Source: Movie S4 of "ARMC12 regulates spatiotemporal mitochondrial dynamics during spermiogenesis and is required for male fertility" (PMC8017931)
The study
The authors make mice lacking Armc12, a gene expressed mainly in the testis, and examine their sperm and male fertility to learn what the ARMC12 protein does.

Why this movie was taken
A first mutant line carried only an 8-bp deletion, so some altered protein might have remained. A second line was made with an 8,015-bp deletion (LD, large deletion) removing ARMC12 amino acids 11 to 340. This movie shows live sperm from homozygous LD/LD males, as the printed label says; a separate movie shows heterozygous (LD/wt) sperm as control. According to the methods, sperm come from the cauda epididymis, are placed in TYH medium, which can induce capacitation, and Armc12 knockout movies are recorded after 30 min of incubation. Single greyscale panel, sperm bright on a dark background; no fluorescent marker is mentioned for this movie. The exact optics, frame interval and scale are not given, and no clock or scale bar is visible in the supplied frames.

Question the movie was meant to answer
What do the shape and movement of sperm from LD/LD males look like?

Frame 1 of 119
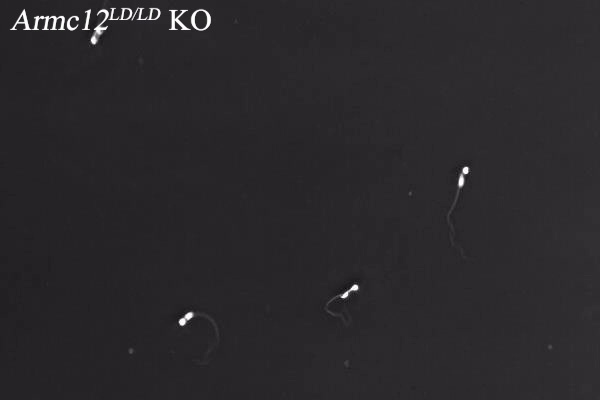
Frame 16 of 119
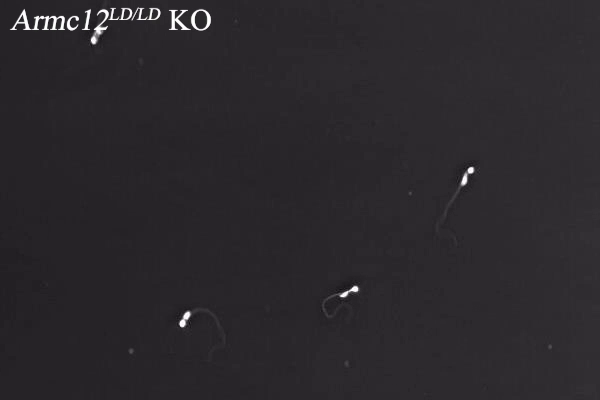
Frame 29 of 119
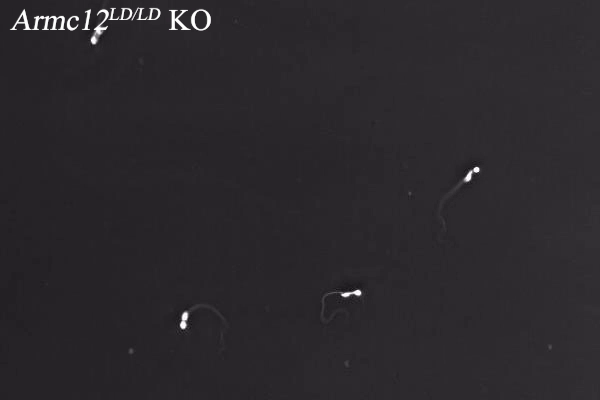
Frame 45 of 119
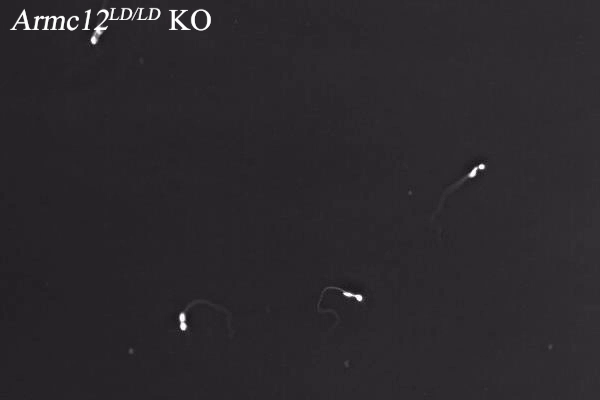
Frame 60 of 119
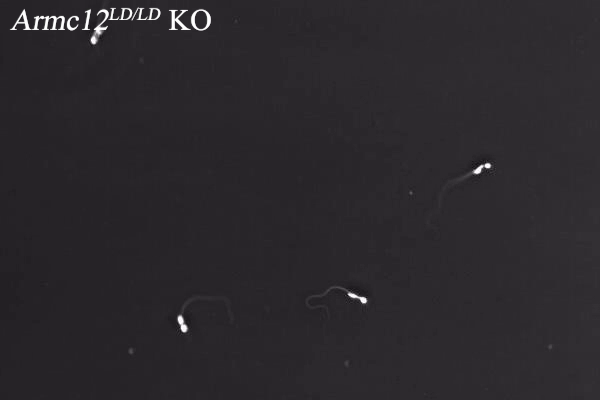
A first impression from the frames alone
The segment from head to bright body acts as a rigid unit while the tail beyond it beats. Frames: the axonemes bend through repeated cycles, but the stretch between head and bright body stays straight in all three moving cells and tilts together with the head. Bending begins just beyond the body. Knowledge: a normal mouse midpiece takes part in the beat, and my notes record it curling in the heterozygous control. Inference: midpiece function is lost selectively while distal dynein activity is spared. Disorganized mitochondria or a retained mass could act as a stiff sleeve, or local ATP supply or signalling could fail. The bright body's identity is unknown, and its large size and position close to the head also need explaining.

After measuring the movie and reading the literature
Mutant sperm front end barely bends, perhaps folded
In all five measured sperm lacking ARMC12 the short stretch between the two bright blobs at the front barely bends while the rear of the tail keeps moving, and the paper's own stained images suggest that displaced mitochondria, often with the midpiece folded over, are a likely but untested reason.

Untested first: nothing here measures stiffness, energy supply or signalling, and no marker shows which blob is the head in the moving LD/LD sperm. Cause is therefore inferred.

A normal mouse sperm bends its midpiece strongly. In five of five heterozygous sperm the first 10 pixels from the head change bend with an SD of 18.7-28.0 degrees; in five of five null sperm (three LD/LD, two indel) the figure is 1.0-5.5, or 1.6-6.7 by an earlier trace. Matching the length matters, because the null segment is about half as long (7-11 against 16-18 px). Fast head swing also falls, from 18-23 to 2.0-4.5 degrees, while the distal tail keeps moving. The difference follows genotype in four movies, but with one movie per genotype and ten cells.

Parts of the description fail. One of three LD/LD sperm is kinked by a constant 30 degrees. In three of five nulls the tail remains quiet for 20-30 px beyond the body, so bending does not begin just past it. LD/LD b and indel cell a flex more (6.3 and 9.8 degrees), the latter slowly at the body as well.

The paper's stills help. DsRed2 and JC-1 show that the extra mass is mitochondrial. In both LD cells displayed, the tail emerges beside the head, as though the midpiece were folded back. In the indel line my reading by eye is mixed: with the IZUMO1 head marker, two of four isolated sperm have a knob leading and the head beside the tail, and two the reverse; JC-1 gives about three and three. In the movies, parallel strands appear in one of five nulls, an indel cell, and in none of the LD/LD cells; blob shape did not settle identity. Electron microscopy shows an unfolded null. Hence the reader's 'head' may be the mitochondrial knob in some cells.

I favour mechanical constraint by displaced mitochondria, with or without folding (about 60%). It does not explain the quiet zone beyond the body, which leaves room for a flexibility defect like that of calcineurin or SPATA33 mutants. Energy failure is disfavoured by JC-1. Adhesion may contribute in three cells with small displacement, but LD/LD a travels 45 px and is equally stiff. 'Selective loss of midpiece function' is partly supported as a description; a folded or obstructed midpiece need not have lost motor function.

The paper reports shape, mitochondria and poor progression; I found no stiffness or waveform analysis. Ccdc112 mutants already combine a stiff midpiece with a bad sheath, so this is a new example of a known kind.

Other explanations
1. Impaired active bending or flexibility control, as in calcineurin or SPATA33 mutants (about 15%, may coexist). For: those nulls have an inflexible midpiece and SPATA33 binds VDAC2, as ARMC12 does; quiet zone past the body in 3 of 5. Against: those mutants have normal sheath structure; calcineurin is untested here.
2. Local energy failure (about 5%). Against: JC-1 ratio 1.8 versus 1.9, bright JC-1 in null midpieces. JC-1 does not measure ATP delivery.
3. Head adhesion to glass (about 5%). For: LD/LD b, c and -8/-8 b have net head displacement of only 18, 10 and 9 px. Against: LD/LD a moves 45 px and is as stiff; adhesion alone should not stop midpiece bending (established knowledge).
4. Cytoplasmic droplet or other non-mitochondrial mass as the stiffener (about 5%). For: a body is also present in controls, at the midpiece end. Against: JC-1 and DsRed2 label the null mass.
5. Short segment or saturation hiding bends (about 5%). Against: matched-length controls give 18.7-28.0 deg in 5 of 5 cells.
Remaining 5%: none of these.

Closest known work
PMC12218091 (opened by passages), nearest: Ccdc112 KO, abnormal mitochondrial sheath, 88% stiff midpieces versus 22% in wild type, waveform measured. Same: stiff midpiece with a bad sheath. Differs: gene, and principal-piece amplitude also falls.
PMC8536318 (opened by passages): Spata33 and calcineurin KO, inflexible midpiece with normal structure.
PMC6473107 (opened by passages): Gk2 KO, fragmented sheath, tail bent near the annulus, low motility; stiffness not found in the passages read.
PMC8017931 (source, opened): same sperm, shape and CASA.
Left as new: a measured loss of proximal bending in Armc12 nulls (5 cells) and the quiet zone beyond the body (3 of 5).

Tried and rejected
Blob aspect ratio and flux to tell head from mass: inconclusive. Blob distance alone: replaced by matched-length bend, then by a trace independent of the second blob with the omitted control added. First path trace had an S-shaped saturation artefact; replaced by lateral recentring. Plain SD of tail angle in LD/LD c was inflated by tracking jumps; robust spread used. Searches for bent or hairpin sperm and partner genes gave no closer paper by title and opening. Could not be run: mitochondrial or head marker in the moving LD/LD cells, ATP reactivation, high-frame-rate curvature.

